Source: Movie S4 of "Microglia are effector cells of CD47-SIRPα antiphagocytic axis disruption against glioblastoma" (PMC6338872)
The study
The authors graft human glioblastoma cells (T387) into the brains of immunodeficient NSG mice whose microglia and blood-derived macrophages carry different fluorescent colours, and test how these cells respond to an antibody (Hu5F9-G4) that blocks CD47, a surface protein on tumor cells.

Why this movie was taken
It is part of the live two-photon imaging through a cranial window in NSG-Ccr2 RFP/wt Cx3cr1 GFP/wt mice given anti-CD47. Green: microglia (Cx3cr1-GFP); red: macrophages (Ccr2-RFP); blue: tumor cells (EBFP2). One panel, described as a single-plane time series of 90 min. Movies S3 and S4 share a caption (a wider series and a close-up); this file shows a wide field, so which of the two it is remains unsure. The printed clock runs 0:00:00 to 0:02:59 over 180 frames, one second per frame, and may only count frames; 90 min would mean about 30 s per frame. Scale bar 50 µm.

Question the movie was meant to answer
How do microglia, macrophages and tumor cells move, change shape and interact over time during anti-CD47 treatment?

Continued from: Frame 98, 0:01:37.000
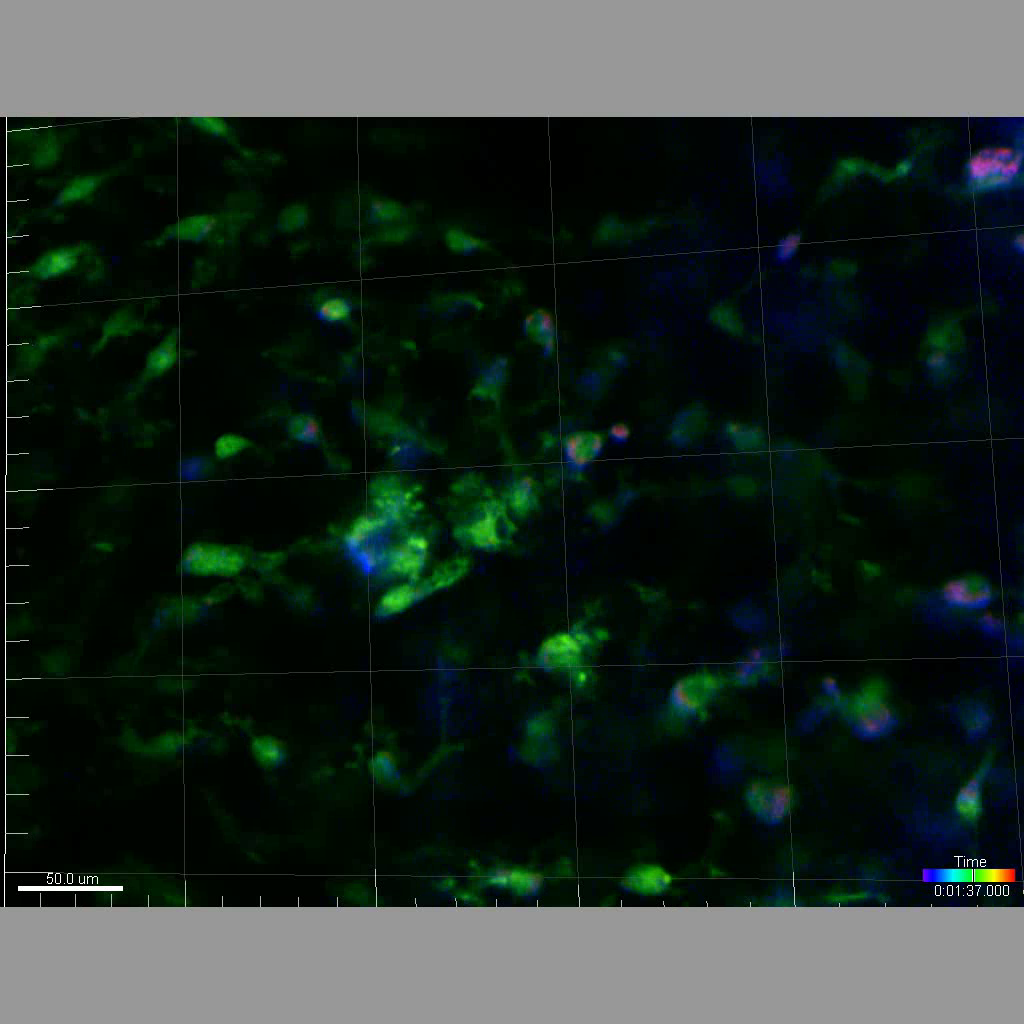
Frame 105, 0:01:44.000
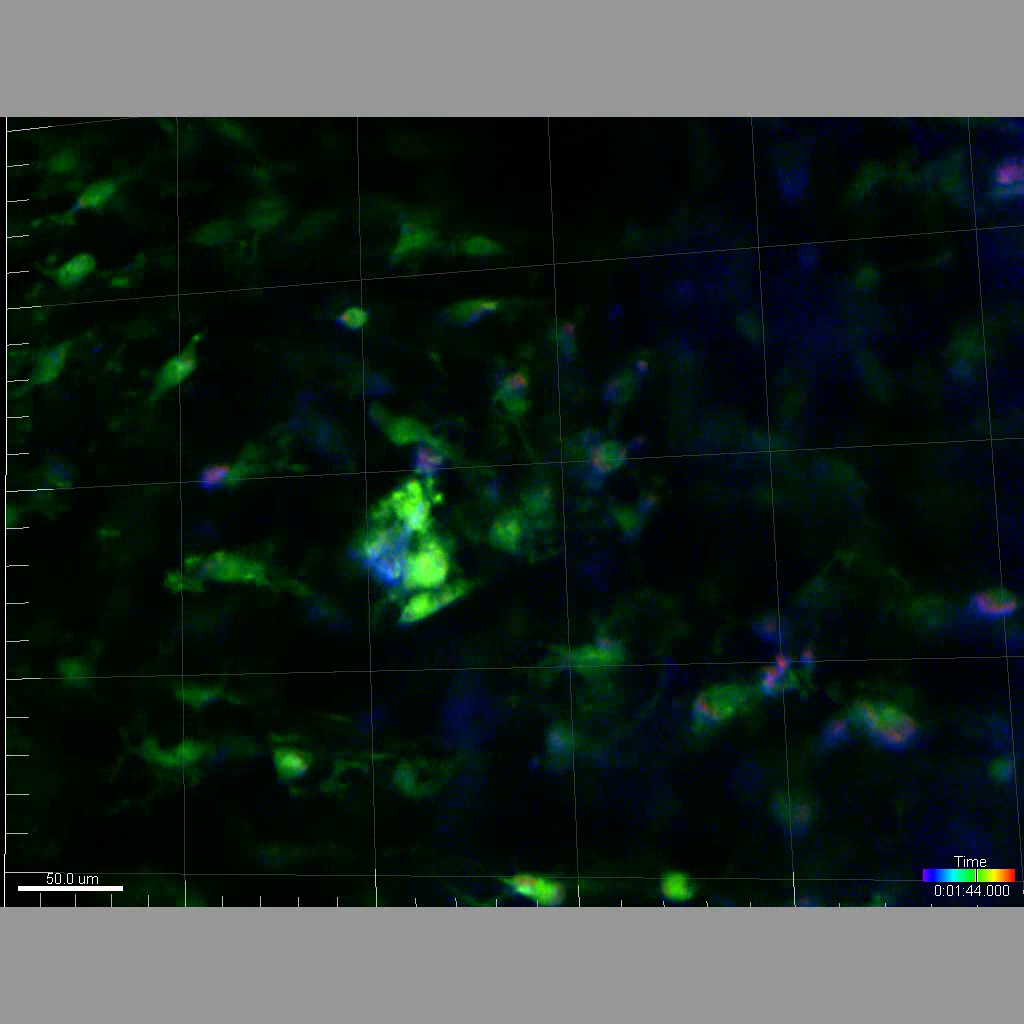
The cluster's phagocytes now look more tightly packed around the EBFP2 patch. Lobed GFP brightens stepwise above it, and a smooth, rounded GFP body about 20 µm across fills in along its flank. The patch becomes paler where GFP overlaps it, which could mean tumor material being wrapped. However, the adjoining vacuolated body fades, and a ruffled GFP cell lying toward the tumor loses its projections, while the tissue drifts about 10-12 µm, so a new depth explains this as well as spreading or recruitment. The spindle beneath loses part of its thin end, which weakens spreading as the cause of its earlier lengthening.

Nearer the tumor, the formerly tapered phagocyte, with RFP along one edge, elongates by about 5 µm toward an irregular RFP/EBFP2 structure that sharpens beside its tip. This may be early contact with a macrophage or tumor debris, and it is the object this cell was pointing at. Other RFP/EBFP2 spots sharpen elsewhere, so the structure probably came into plane rather than arrived. No transfer or engulfment is seen.

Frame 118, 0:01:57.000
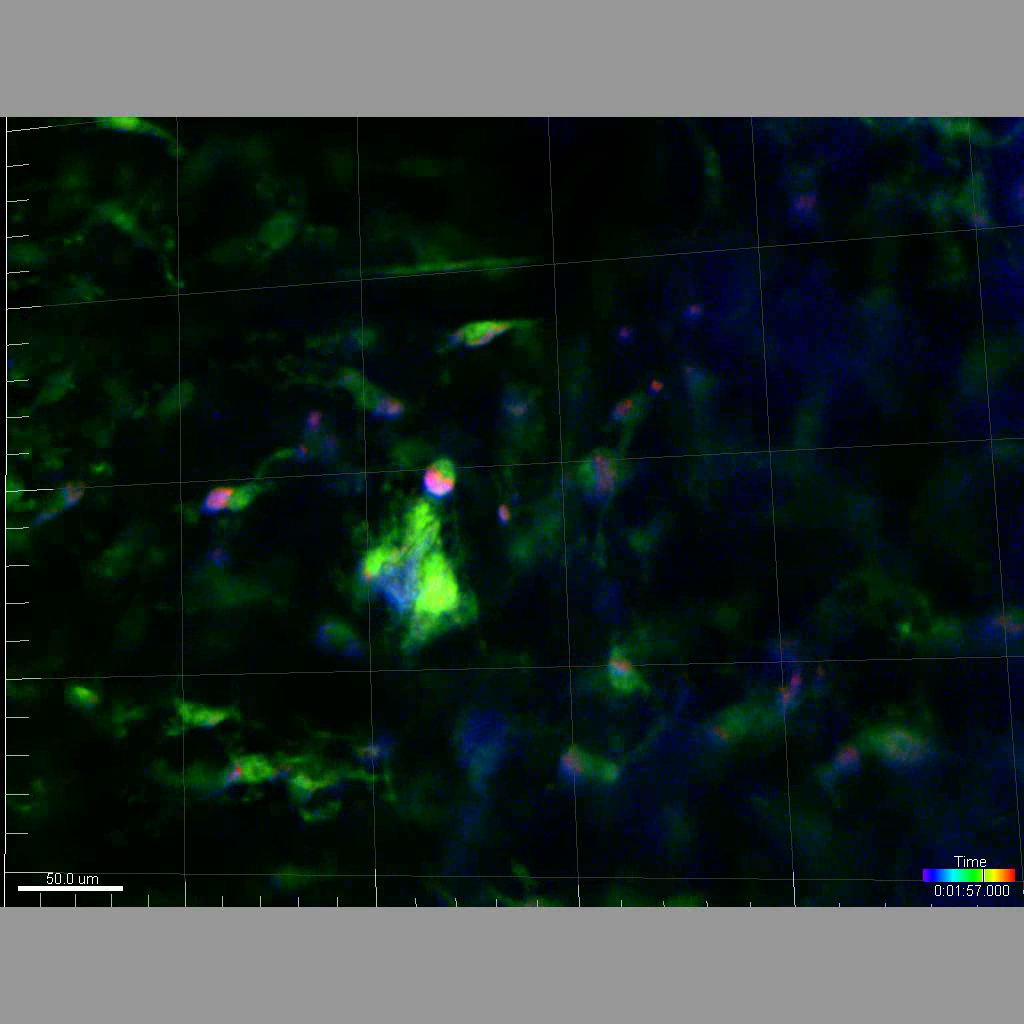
The cluster's phagocytes now appear as one closely joined mass around the EBFP2 patch. The spindle beneath loses its clean outline and its dark gap from the rounded body, becoming a broad, ragged GFP margin with short projections. GFP strands cross the EBFP2, and a lobe edged with RFP appears on its far side. Actin-driven spreading over tumor material could do this. However, the tissue drifts about 12 µm, and cells across the field change together, most clearly midway, so a new depth is likelier. The spindle may therefore have been an edge of a larger cell, not a separate one as I implied.

The RFP/EBFP2 body at the cluster's tip was already there and travels with it; it now shows as a smooth sphere about 15 µm across with a GFP cap. This resembles a phagocyte packed with cargo, though autofluorescence or Ccr2-RFP could contribute. On the low-tumor side, a rounded microglia-like cell gives way to branched processes, again probably sectioning. No engulfment is seen.

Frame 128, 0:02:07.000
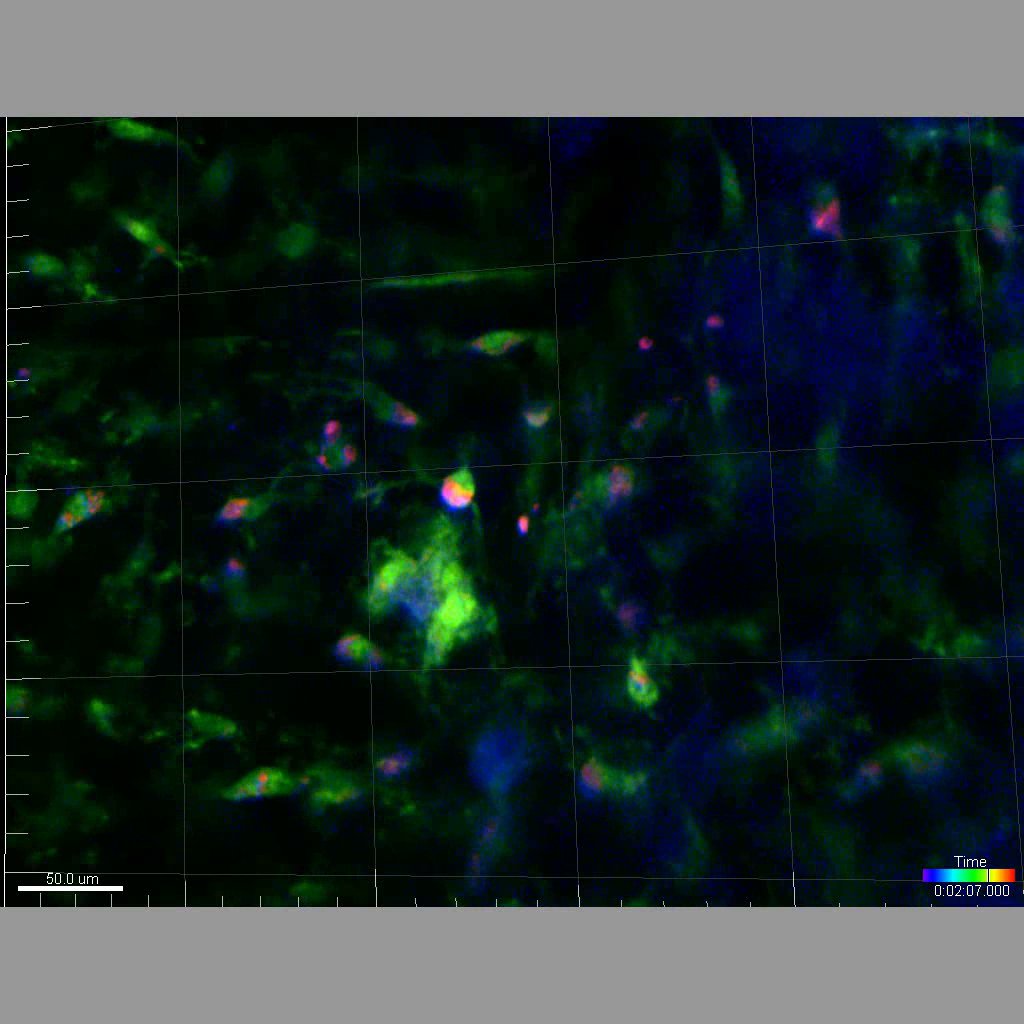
The sphere at the cluster's tip now looks like the cargo-filled body of a separate phagocyte. Fine GFP processes come into view stepwise from its cap, one running sideways for roughly 30 µm and another descending beside the cluster, while RFP/EBFP2 stays on the opposite side. This branching favours a loaded microglia-like cell over free debris, though the cargo could still be autofluorescent. The processes probably entered the plane: the tissue drifts about 11 µm, and RFP grains sharpen around several GFP bodies elsewhere.

The cluster becomes dimmer and more ragged, but its GFP lobes still surround the EBFP2 patch, which neither shrinks clearly nor enters a cell. Below it, a smooth EBFP2 body about 25 µm across sharpens, with a faint tail. It is probably an intact glioblastoma cell, with no GFP rim or cup at this depth. CD47 blockade removes an inhibitory signal, but engulfment still needs contact and pro-phagocytic signals. No engulfment is seen.

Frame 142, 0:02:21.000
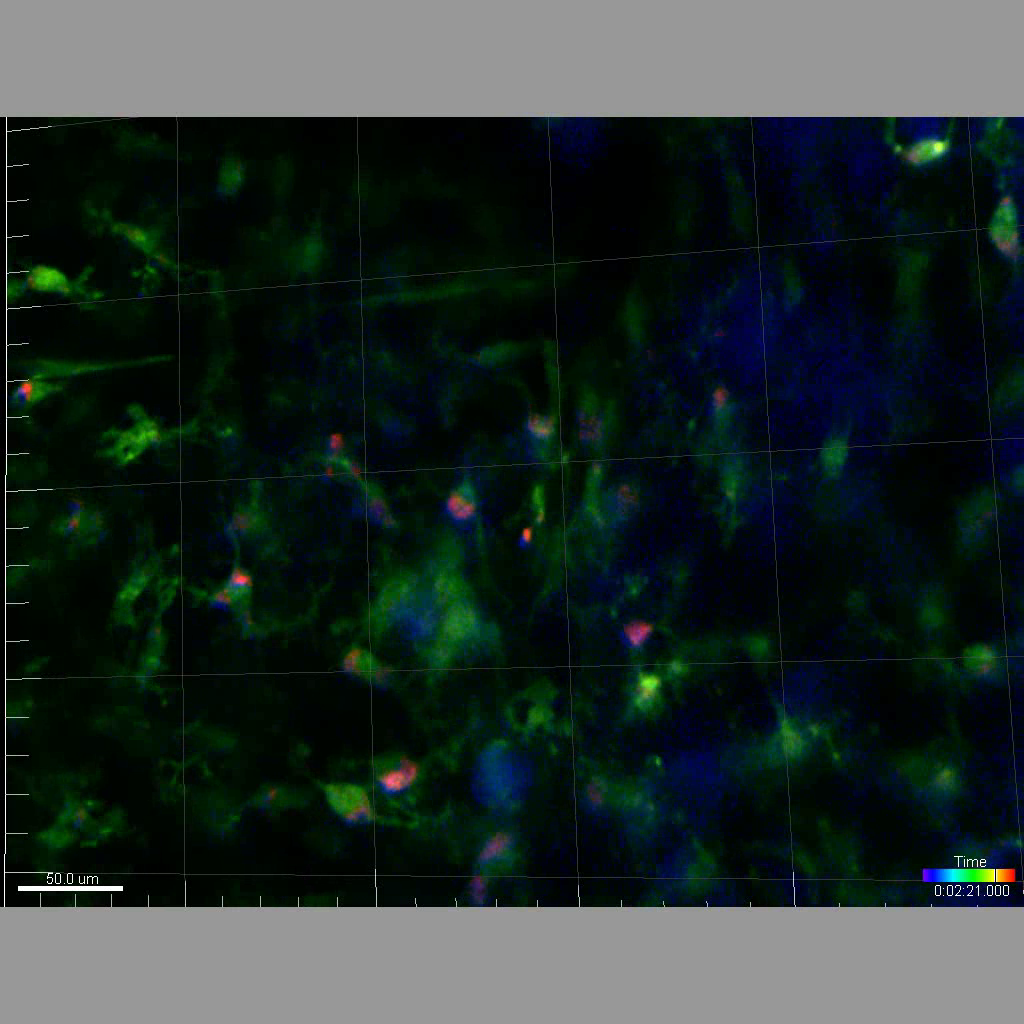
The cluster's phagocytes are not dispersing or digesting their EBFP2 patch; the section is moving past them. Their GFP dims, recovers, then dims again, while the branched cell toward the low-tumor side and the rounded cell beneath sharpen, soften and sharpen in step. Neither cell loss nor bleaching explains such reversal. The tissue drifts about 6-8 µm, with spacing largely kept.

The new depth favours cargo lying within branched phagocytes. Near the cluster, a former RFP/EBFP2 spot now sits on a GFP body with a thin upward process and an arcing one about 40 µm long, typical of microglia, although autofluorescence remains possible. Below, a rounded GFP cell about 20 µm across lies against an RFP-rich cell, probably microglia-like and macrophage respectively, with no visible transfer.

A thin GFP arc comes to cap one edge of the smooth EBFP2 body, probably a glioblastoma cell, near a ring-shaped GFP structure and fine processes. The body keeps its size and outline while its centre dims by about a fifth. This could be first contact by a microglial process, but the moving section could also expose a phagocyte already there. The arc covers only a small part of the rim, and no closed cup or engulfment is seen.

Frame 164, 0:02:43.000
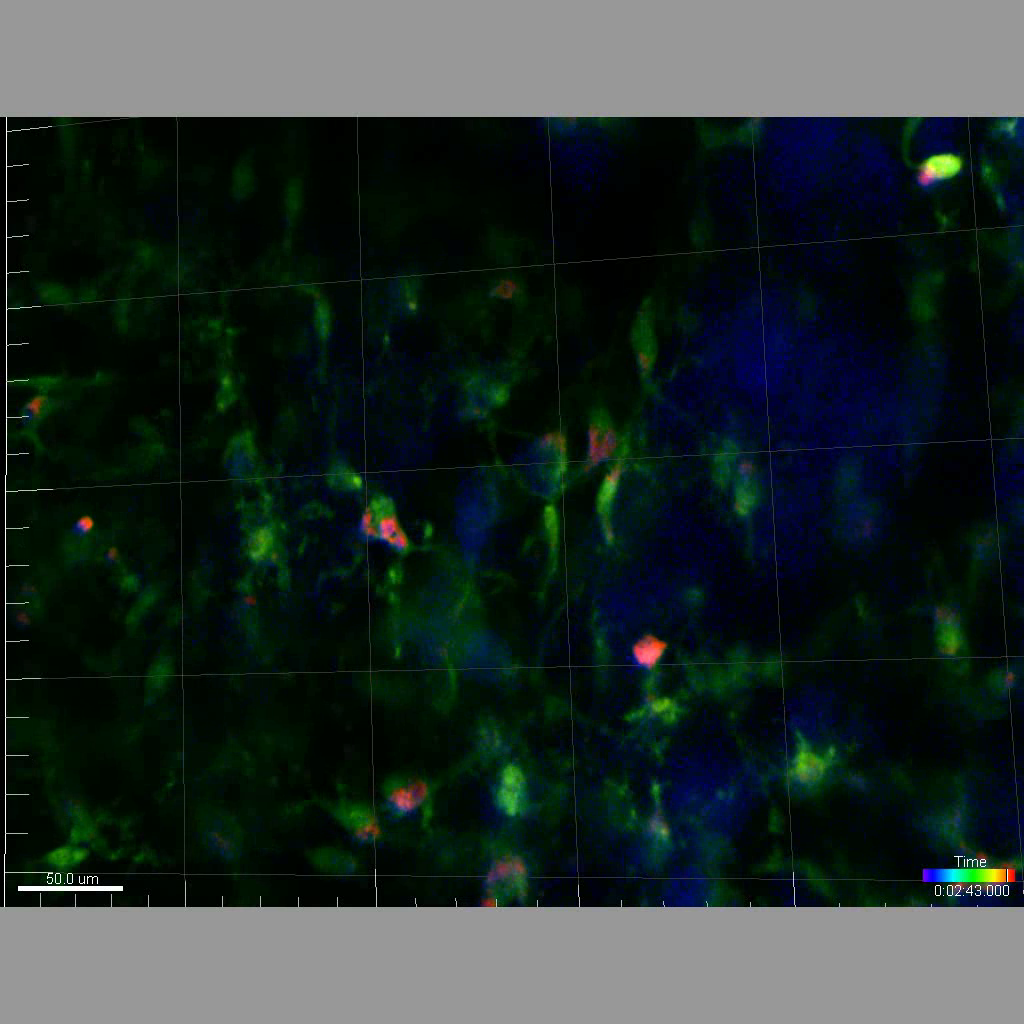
A GFP-bearing phagocyte most likely presses directly against the smooth EBFP2 cell. The GFP arc on its edge brightens, a GFP column then widens through the middle of the EBFP2 body, and an oval GFP body about 25 µm long takes its place: GFP there nearly triples while EBFP2 falls by about half. Midway, EBFP2 partly recovers and GFP drops just as the tissue jumps about 3 µm, then the trend resumes, so at least part of the exchange is the section moving between stacked cells. EBFP2 flanks a GFP core, whereas engulfment should put GFP around EBFP2, so a phagocyte above or below the tumor cell fits better. Engulfment out of this plane is not excluded, but it is not shown.

The same back-and-forth occurs at the cluster's tip: RFP in the sphere fades, partly returns and fades again, leaving an elongated EBFP2 body that may be tumor lying beside the loaded phagocyte. Nearby, a GFP body gains sharp RFP grains around small dark spaces, consistent with vacuoles and cargo.

The RFP-rich cell brightens while its rounded GFP neighbour becomes ragged, joined to it by a thin stalk. This suggests macrophage-microglia contact, without visible transfer. Both drift about 10 µm with the tissue; neither migrates.

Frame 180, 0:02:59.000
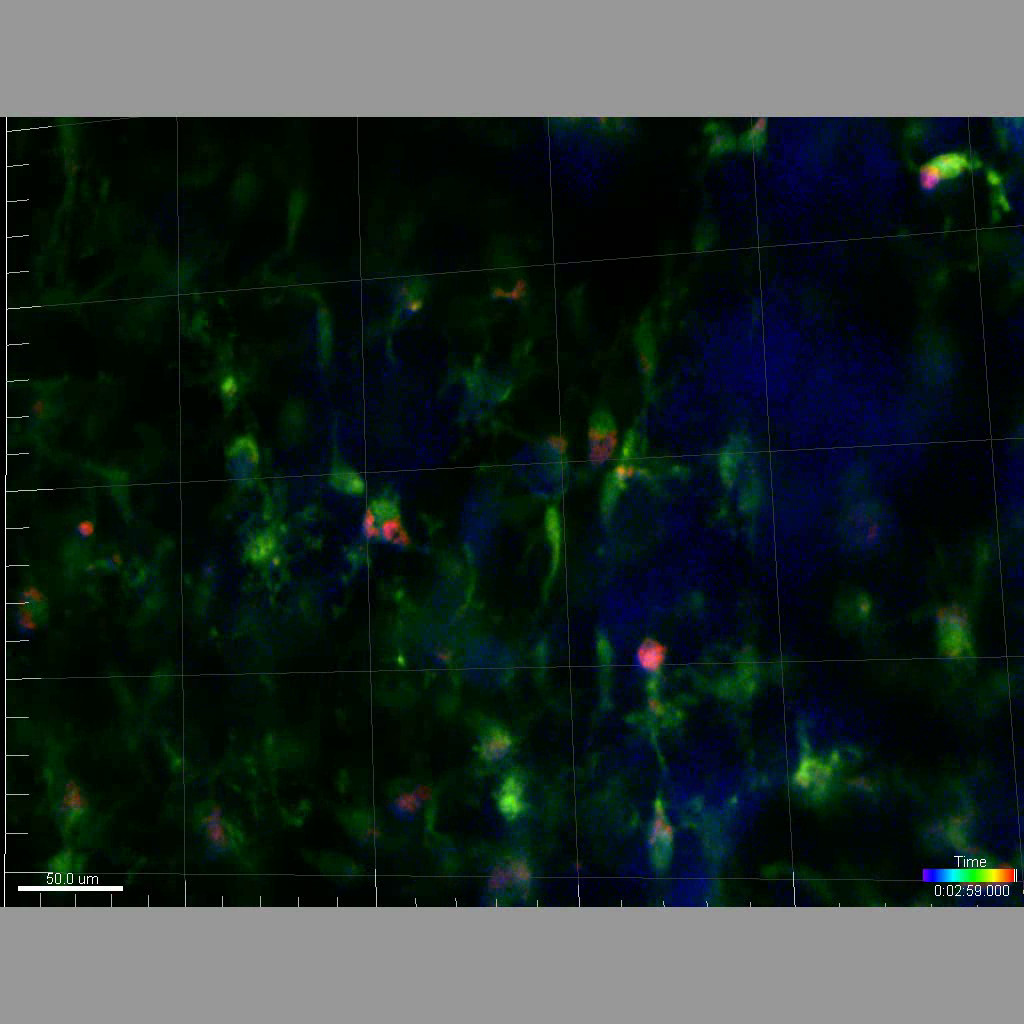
The phagocytes end the movie in place, linked by contacts. The RFP-rich cell, probably a macrophage, moves only about 2 µm and keeps its stalk to the ragged GFP microglia-like cell. An RFP-positive grain lies along that stalk, but it does not travel, so transfer is not shown. Below, the ragged cell gains a thin, straight GFP process about 20-25 µm long that points at a tapered body containing GFP, RFP and EBFP2. Its tip advances only 2-3 µm and a gap of roughly 7-10 µm with little GFP remains, so contact is not shown. This could be a microglial process reaching for a loaded phagocyte or tumor fragment. However, another RFP cell nearby dims, brightens and dims again over the same frames, so the section is still moving in depth and an existing process may simply have entered it.

The grainy GFP/RFP cell retains its cargo in place, and the oval GFP body looks smaller beside a grain-bearing neighbour, probably for the same reason. Overall, this sequence supports settled phagocytes in close contact with tumor during CD47 blockade. No complete engulfment is seen, and one plane could miss it.

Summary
Microglia (Cx3cr1-GFP) and macrophages (Ccr2-RFP) detect and can engulf tumor cells. In other work, CD47 signalling through SIRPα restrains engulfment, and Hu5F9-G4 lifts that brake. Here, phagocytes mostly held their positions relative to neighbours over short intervals, while the tissue drifted and jumped (0:00:16, 0:00:36, 0:01:09) and the section changed depth. GFP cells ranged from branched to compact, many with RFP/EBFP2 grains. The best-supported cell-driven event is a GFP process that reached a grainy cell, with ruffling lobes nearby, while most of the field stayed stable (0:00:39–0:00:46). A spindle-shaped cell gained about 8 µm on its neighbours (0:01:09–0:01:16) and a tapered cell advanced later (0:01:30–0:01:37), but depth change could explain both. GFP-rich phagocytes, about 190 µm from the opening cluster, enclosed an EBFP2 patch (0:01:37–0:02:07). Later, a GFP arc capped a probable tumor cell and a GFP body replaced it in the section, with one brief reversal (0:02:15–0:02:43), and a stalk joined an RFP-rich cell to a GFP cell (0:02:43–0:02:59). The more widespread EBFP2 at the end need not mean tumor growth.

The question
Partly. The movie shows close association between phagocytes and tumor signal best at 0:01:37–0:02:07, and probable microglia–macrophage contact at 0:02:43–0:02:59. Within short windows, most cell bodies stay put relative to neighbours, and process movement is credible only where the plane is stable. Longer migration is not resolved, because the 0:00:00, 0:01:08 and 0:02:59 frames sample largely different cells, so no population is followed throughout. Tumor cells show no clear independent movement. The authors' caption for this pair of movies reports active microglial phagocytosis; the nearest sequence here (0:02:15–0:02:43) shows contact, with GFP inside an EBFP2 outline rather than around it, and no complete engulfment. RFP/EBFP2 overlap cannot prove uptake: in the paper's untreated series (Movie S5), RFP-bright areas also almost all carry EBFP2-channel signal, though display settings may differ. Without a matched control or confirmed frame interval, nothing can be attributed to anti-CD47 or given a firm speed.

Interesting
1. RFP/EBFP2 grains occur within GFP cells even where diffuse EBFP2 is sparse (0:00:00, 0:00:36). They could be ingested tumor material in phagocytes that spread outward, or lipofuscin-like autofluorescence, which occurs as granules in microglia even of young mice and can confound engulfment measurements [PMC8973892, PMC10624656]. I am confident of the pattern, not its origin. Grafting unlabelled tumor, spectral or lifetime imaging, and staining for LAMP1 with a human antigen would separate these.

2. The RFP-rich cell and its GFP neighbour share a thin stalk holding an RFP-positive grain that does not move (0:02:43–0:02:59). This might allow cargo sharing between macrophage and microglia. Contact is moderately likely; transfer is a guess. Fast volumetric imaging, photoconverted cargo and correlative electron microscopy could test it.

3. Several GFP bodies surround one EBFP2 patch (0:01:37–0:02:07), perhaps sharing the clearance of a target too large for one phagocyte. Close packing is fairly certain; cooperation is speculative. Drift-corrected stacks with a tumor death reporter and a pH-sensitive tumor label, with and without Hu5F9-G4, would show whether the target is alive and being consumed.

